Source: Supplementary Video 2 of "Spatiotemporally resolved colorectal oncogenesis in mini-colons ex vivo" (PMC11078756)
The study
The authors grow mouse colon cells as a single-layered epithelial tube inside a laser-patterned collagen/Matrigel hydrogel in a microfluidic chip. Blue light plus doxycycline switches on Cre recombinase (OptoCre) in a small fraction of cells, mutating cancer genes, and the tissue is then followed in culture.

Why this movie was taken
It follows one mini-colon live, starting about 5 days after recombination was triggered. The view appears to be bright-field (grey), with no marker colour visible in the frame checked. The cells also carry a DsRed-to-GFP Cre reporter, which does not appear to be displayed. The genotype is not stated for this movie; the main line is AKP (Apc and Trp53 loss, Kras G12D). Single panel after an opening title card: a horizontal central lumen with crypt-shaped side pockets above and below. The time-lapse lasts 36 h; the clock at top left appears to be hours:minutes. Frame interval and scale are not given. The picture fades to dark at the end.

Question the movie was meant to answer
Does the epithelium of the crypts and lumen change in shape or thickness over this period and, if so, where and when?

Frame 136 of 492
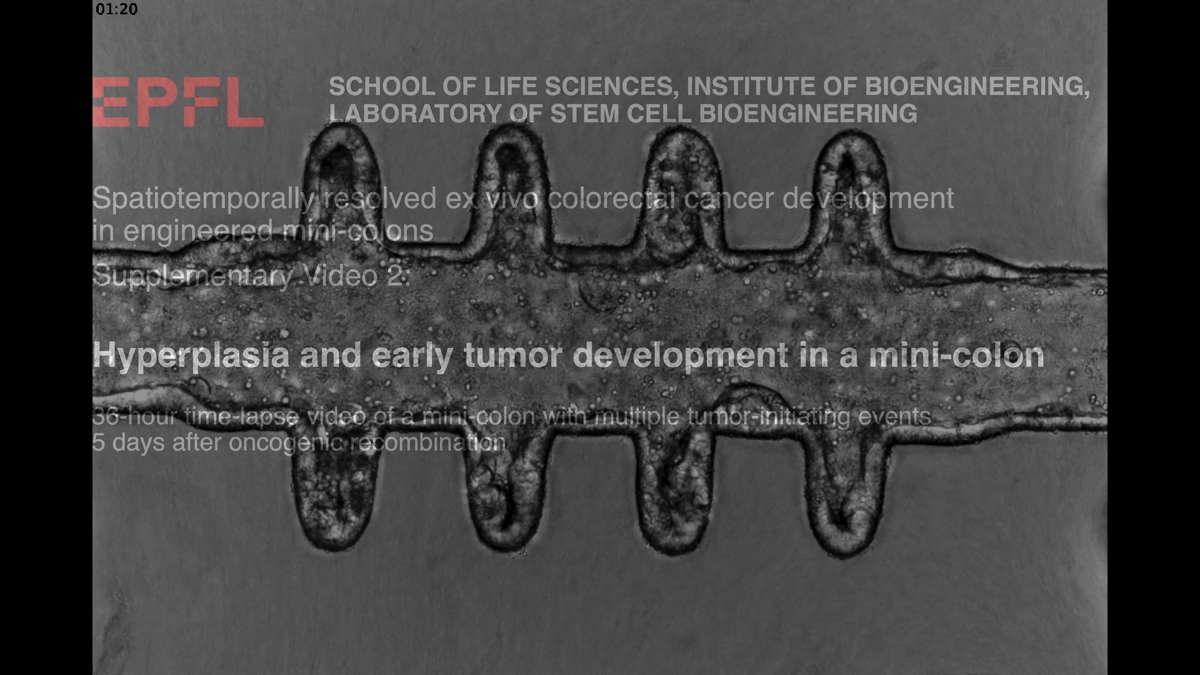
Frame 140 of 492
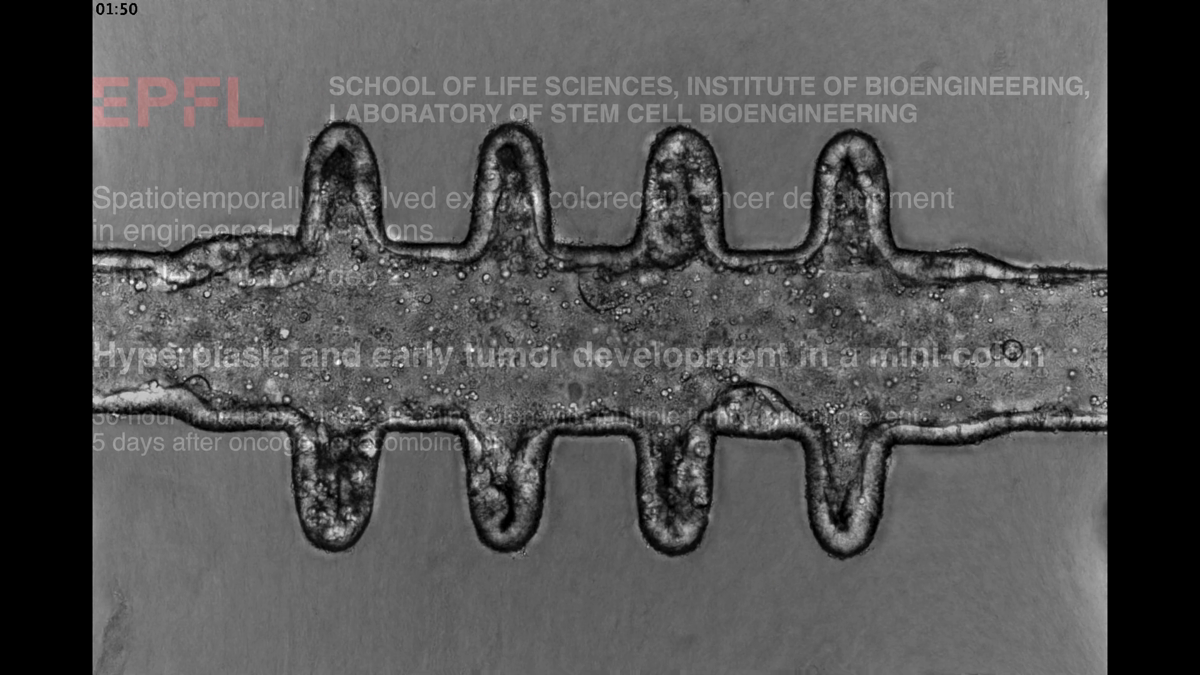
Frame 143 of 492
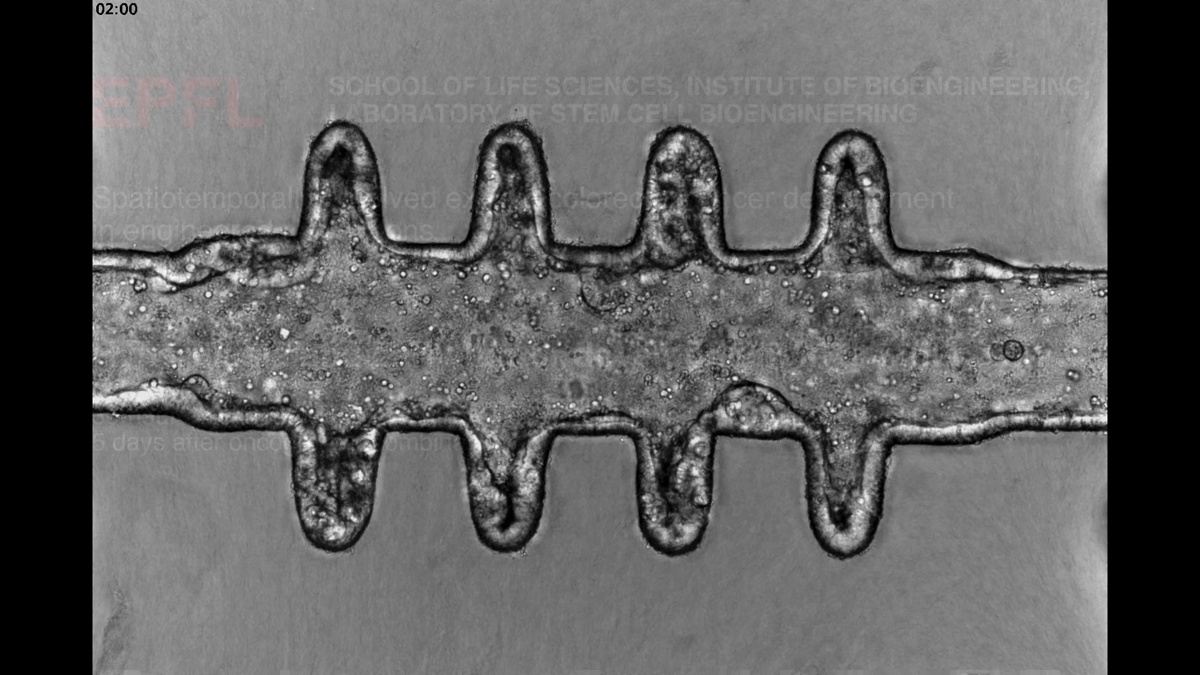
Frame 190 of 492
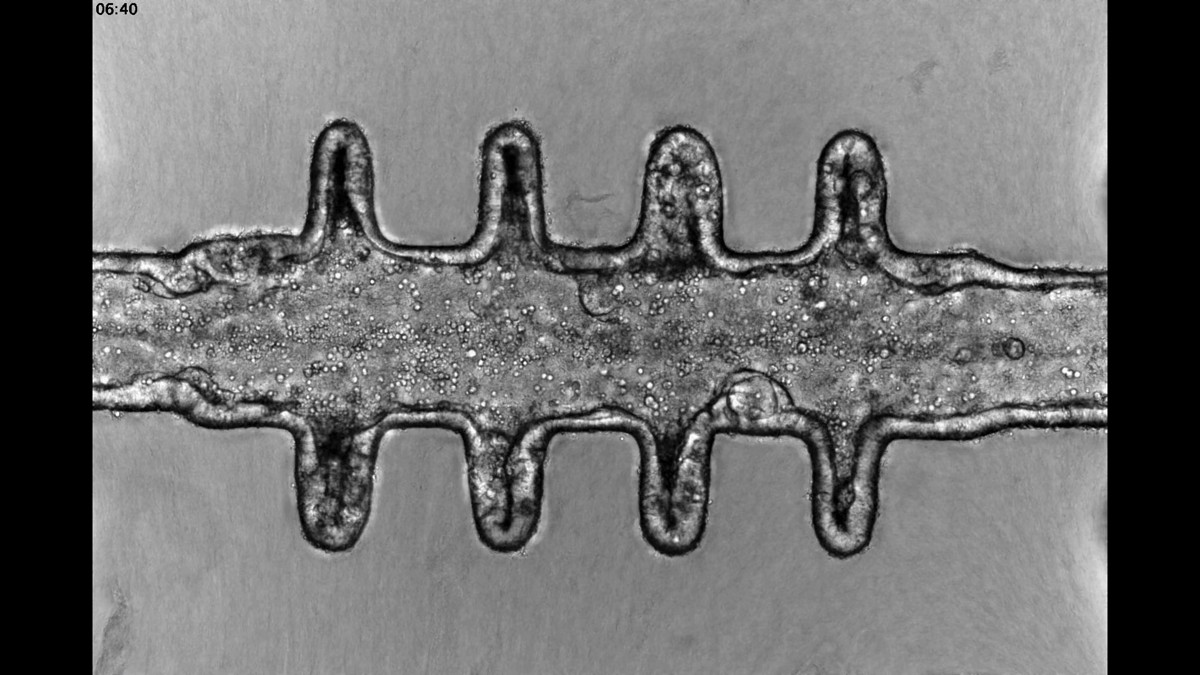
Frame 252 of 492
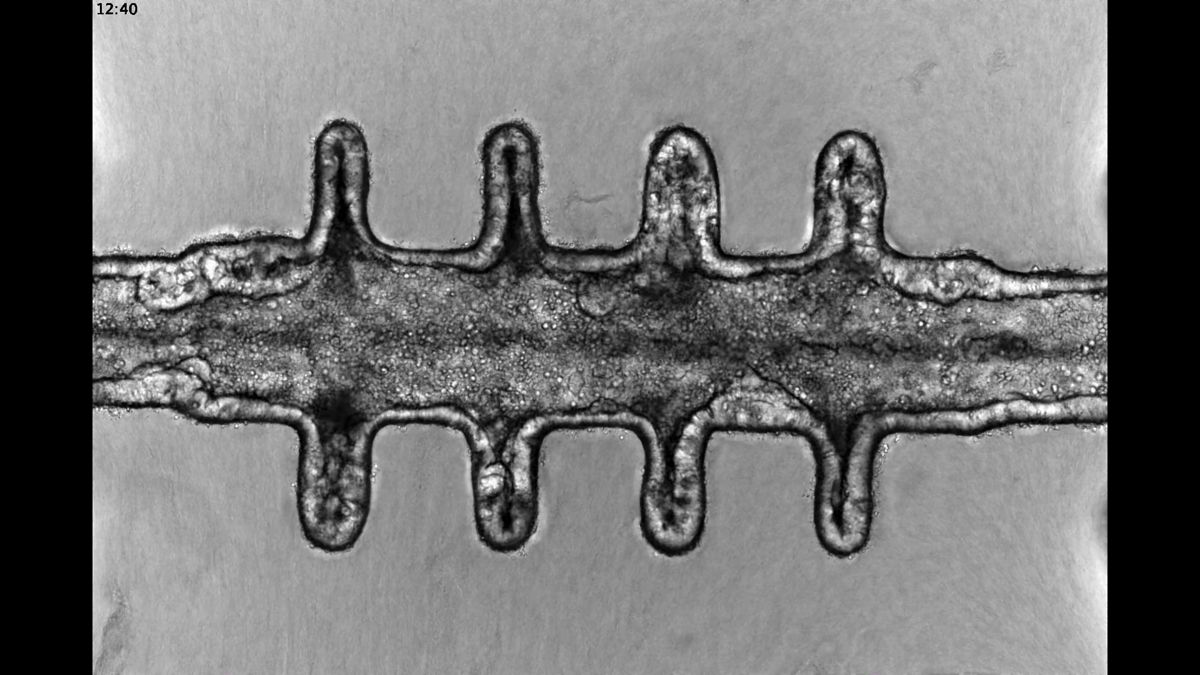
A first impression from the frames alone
Crypts begin narrowing together after about two stable hours, by radial closure without shortening. Seen: crypt outlines are steady to about 02:00, then move inward on both rows, mostly by 12:40, with lumens becoming slits and length unchanged. The third upper crypt, packed with bodies, resists. Inference: near-synchronous onset in crypts with and without visible lesions suggests a tissue-wide trigger such as loss of luminal pressure, circumferential contraction, or a response to a medium or handling change, rather than clonal growth. Radial change without axial change points to anisotropic tension or to a stiffer constraint along the crypt axis.

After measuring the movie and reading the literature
Crypts of a mini-colon narrow together overnight
Over about ten hours seven of eight crypts in a lab-grown mouse colon tube, and the tube itself, narrow on similar time courses while the crypt tips stay put; a second mini-colon does it too, so it does not look like a local effect of single tumours, but the cause was not tested.

What cannot be tested comes first: there is no time-lapse of unmutated tissue, no record of perfusion or pressure, and no tension marker. So the cause stays open.

What is seen is solid. In the main movie 7 of 8 crypts lose 10-32% of their outer width between about 1 and 13 h; 5 of 8 lose more than 15%. The third upper crypt, packed with bodies, loses about 5%. The tube narrows 6-8% at 3 of 3 positions. The seven crypts pass a tenth of their fall at 2-3 h and half at 5-8 h. Loss is gradual, so the first reader's "two stable hours" overstates a switch. Tips hold still in 8 of 8 crypts while the tube wall comes in, so crypts become about 5-7% deeper relative to the tube wall.

The wall itself does not thicken. In the two clearest crypts it stays 22-23 px while the lumen drops from 26-28 to 10-11 px. The fourth lower crypt agrees until late; the third lower crypt agrees poorly, with little lumen loss and a thinner wall.

Drift is only 1-2 px, and most gel beyond 20 px from a crypt wall moves about 1 px or less while the wall moves ten or more. The tracker recovered imposed shifts in 18 of 18 patches. This suggests that the epithelium draws off, or strains only a thin layer of, its gel. Two of three informative granules stay behind, one mostly follows, and roughness beside the wall does not rise, so retraction is unproven.

In Video 3, 8 of 8 crypts narrow by roughly 13-18% with fixed tips, but without any lag. Its obvious tumour sits in the tube. Stills of one uninduced mini-colon seem narrower on day 9 than on days 6 or 12, judged by eye.

I favour shared loss of luminal volume, perhaps linked to daily perfusion, at about 0.5; active contraction is a serious rival at about 0.3. The different time courses, uneven amounts and still gel count against simple pressure release. The reader's tissue-wide reading is supported for two induced mini-colons; the trigger and anisotropic tension are untested.

The source text searched and figures opened do not report it. The nearest paper opened, PMC11999871, ties lumen loss to crypt closure in closed organoids. What remains new is the measured case in this device, with a practical warning: control time since perfusion before reading crypt width as hyperplasia.

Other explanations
1. Active circumferential contraction of the epithelium, partly drawing off the gel: about 0.3. For: fixed tips, still gel with a validated tracker, lag then acceleration, granules g1 and g3 left behind. Against: granule g2 largely carried along; roughness beside the wall did not rise (0.059 to 0.061); the wall did not thicken in U1 or U2 as a contracting sheet might; texture depth unknown; no marker.
2. Gel swelling after a medium change: about 0.07. For: the space between crypts broadens. Against: gel texture hardly moves.
3. Local clonal growth as the cause: about 0.05. Against: shared timing, Video 3. For: amounts vary between crypts, and filled U3 and re-widening L4 fit local content.
4. Focus or processing artefact: about 0.05. Against: small drift, debris in the gel matches at 0.94-0.95 correlation throughout, opposite walls move oppositely, repeat in Video 3. Not excluded: extended-depth-of-field processing or a change of the plane shown.
Remainder, about 0.03: other.

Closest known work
Nearest paper opened: PMC11999871 (passages read). Intestinal organoids: lumen shrinkage or osmotic deflation, with crypt tension, closes crypts; inflation can reopen some states. Same: crypts close as lumen is lost. Different: closed organoids, not an open perfused tube in a moulded gel. What is left as new: the measured joint narrowing of crypts and tube in this device, with tips fixed and gel nearly still.
Abstract only: PMC12807866 (permeability-driven pressure sets lumen shape in pancreatic organoids); PMC5557798 (perfused gut tubes with barrier readout); PMC9858500 (gel softening sets organoid crypt curvature).
The original scaffold-guided mini-gut paper was not found by the search, so a report there cannot be ruled out.

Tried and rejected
- Sharp onset after two stable hours: not supported; gradual rise in the main movie, no lag in Video 3.
- "Nearly all crypts" as an even effect: 7 of 8 at 10% or more, 5 of 8 above 15%.
- Lumens becoming slits everywhere: clear in U1 and U2; not in L3 (lumen 33 to 28 px).
- Exposed-substrate roughness beside the wall: flat, against retraction.
- Upper tube edge before about 1.6 h and tips in the first hour: unusable, title cross-fade.
- Gel patches 14 px from walls: contaminated by the wall fringe. Video 3 near-wall gel tracking: inconsistent between patches, not used.
- My earlier by-eye wall thickness of 18-20 px is replaced by the measurement in a check.

